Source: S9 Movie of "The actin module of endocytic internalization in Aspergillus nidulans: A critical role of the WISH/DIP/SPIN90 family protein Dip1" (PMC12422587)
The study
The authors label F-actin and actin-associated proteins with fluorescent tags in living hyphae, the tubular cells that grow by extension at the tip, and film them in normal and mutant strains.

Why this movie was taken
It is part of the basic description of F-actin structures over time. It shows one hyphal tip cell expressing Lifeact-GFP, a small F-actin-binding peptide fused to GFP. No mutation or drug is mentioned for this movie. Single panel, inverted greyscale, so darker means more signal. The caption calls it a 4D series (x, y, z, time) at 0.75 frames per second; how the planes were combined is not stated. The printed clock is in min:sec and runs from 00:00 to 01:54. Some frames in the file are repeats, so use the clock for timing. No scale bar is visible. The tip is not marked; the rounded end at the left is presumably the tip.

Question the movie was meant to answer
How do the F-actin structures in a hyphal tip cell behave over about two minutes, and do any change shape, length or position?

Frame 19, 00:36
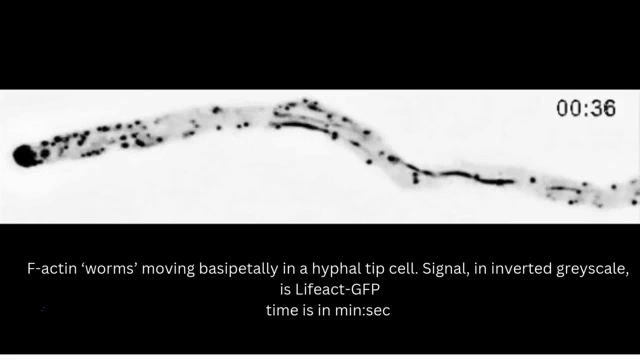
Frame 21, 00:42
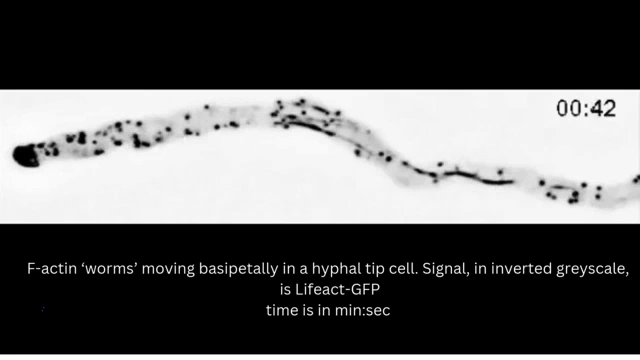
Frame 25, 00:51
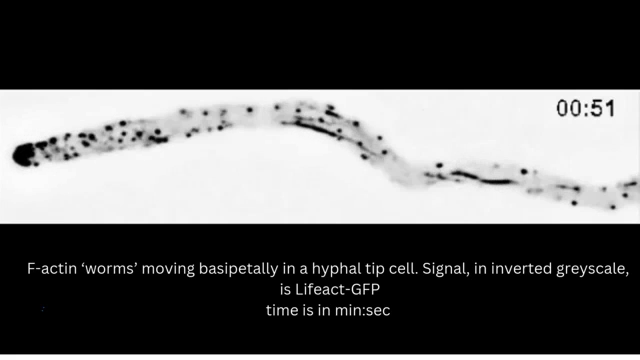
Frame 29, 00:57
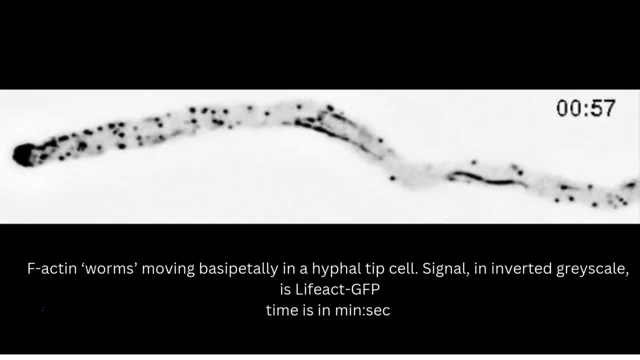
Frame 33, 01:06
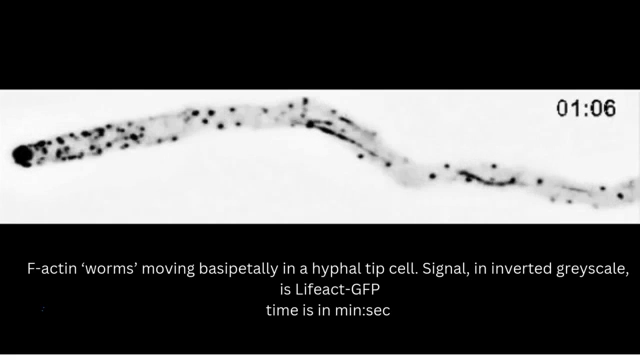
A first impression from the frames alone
Worms lose F-actin mainly at the tip-side end and extend at the basal end, so their filament polarity is a real question. Seen: tip-side pieces of the main worm recede or vanish at about 00:42-00:57, 01:06 and 01:27-01:30. Fine tapers or strands appear at the basal end at 00:57, 01:15 and 01:48, and the mid-cell bundle also sends its fine strand basally. Established: filaments nucleated by a formin at the apex have fast-growing ends toward the tip, and actin is normally lost at the opposite end. Inference: if this were treadmilling, the fast-growing ends would face the base, opposite to tip-nucleated cables. Otherwise the bundles are transported and cut or unbundled at the rear, or have mixed polarity. Features inside the mid-cell bundle move with its ends, which favours transport, but the repeated asymmetry remains unexplained.

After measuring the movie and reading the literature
Moving actin bundles shrink from their tip-side end
In this fungal cell a bundle of actin drifts away from the growing tip while being lost mainly at the end nearer the tip, which the paper's authors already describe, apparently in the same cell, together with the same question about filament polarity.

Long F-actin bundles ('worms') drift away from the tip in this hypha. The first reader proposed that they lose actin at the tip-side end and extend at the basal end, raising a question of filament polarity. The movies hold no polarity marker and no bleached mark, so mechanism is untested. I measured only where length is lost or gained.

Tip-side loss is real. In the main worm about 77 of 116 px are lost at that end over two minutes, in the first case as a front moving inward at about 40-57 s. Total cell signal is steady then, so bleaching is not the cause. Of four bundles with measurable ends, three lose length mainly at the tip side: both in S9 and one in S12. The fourth, in an srv2-delta cell (S21), is mixed: it first lengthens, then loses 27 px at the tip side and 15 px at the base.

Basal extension does not hold for the main worm. An internal gap, tracked independently, stays 36-46 px from the basal end for 57 s while the tip-side length falls to 35 px. Later the gap is lost and only the fitted frame, in which the basal edge stays at 555-570 px, supports this. Basal advance does occur elsewhere: a fine strand in the mid-cell bundle, S12 before release from the tip, and early S21.

The best reading for the main worm is transport with disassembly from behind, about 65%. Several results weaken it: interior parts move at unequal speeds (0.51 against 0.28 px/s), the basal segment also changes in intensity, and the S12 bundle erodes at its tip side while its basal end stands still. Sliding strands or mixed polarity remain open.

The paper already makes the point. Fig 4E, apparently the same cell, colours the tip-side piece that depolymerizes and the worm that shrinks from its trailing end, and the text gives the treadmilling argument almost word for word. It also reports leading-end growth of a second cable, and that worms need formin and lack tropomyosin. An earlier A. nidulans paper proposes that split-off cable pieces travel backward along microtubules. Tip-side loss cannot settle polarity, since CAP can act at barbed ends in vitro.

What remains is a one-worm measurement that disfavours treadmilling for that worm. A bleached stripe would decide it. I score this low.

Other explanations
1. Mixed polarity, or strands sliding within a bundle, about 20%. For: unequal interior speeds, several strands and an advancing fine strand in the mid-cell bundle, forked S21 worm. Against: gap-to-basal distance constant in the main worm.
2. Treadmilling with fast-growing ends toward the base, about 9%. For: tip-side loss, basal advance in S12 before release, early lengthening in S21. Against: no net basal addition relative to an internal gap in the main worm to 57 s.
3. Tip-side pieces leave the recorded planes, about 4%. For: projection not stated. Against: progressive front, neighbouring patches visible.
4. Bleaching or display scaling, about 2%. Against: total signal steady during the first loss.

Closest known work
Nearest: PMC12422587 (source, opened): same tip-side loss, same polarity argument, apparently the same cell. Left as new: only a two-end measurement against an internal gap in one worm.
PMC4860496 (opened by passages): A. nidulans tropomyosin cables; 'Occasionally, longer actin cables are split into two and the backward actin cable is transported backward along the microtubule'. Same: split-off pieces carried basally. Differs: tropomyosin cables from the tip, whereas worms lack tropomyosin; end-specific loss not scored in the passages read.
PMC10692737 (opened by passages): mammalian CAP speeds barbed-end depolymerization in vitro, so tip-side loss in the movies does not fix polarity.
PMC6876575, PMC6876572 (abstracts only): CAP with cofilin speeds pointed-end loss.
PMC2605553 (abstract only): model of retrograde cable flow in fission yeast.

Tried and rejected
The first gap speed (0.51 px/s) used a frame-guided search and is replaced by an independent one (0.39-0.40 px/s to 57 s). Gap tracking after about 60 s is ambiguous and not used. S12 interior windows gave displacements from -13.5 to +5.5 px by window and filter, so internal motion there is unresolved. Edge detection in S10 failed because bundles fold and merge; S11 tip-ward worms, the ideal control, are too small and coarsely sampled. Threshold 15 joined neighbouring bundles. No pixel scale, so px/s only. Basal growth of the S9 main worm was tested and rejected; for the other bundles it is not rejected.

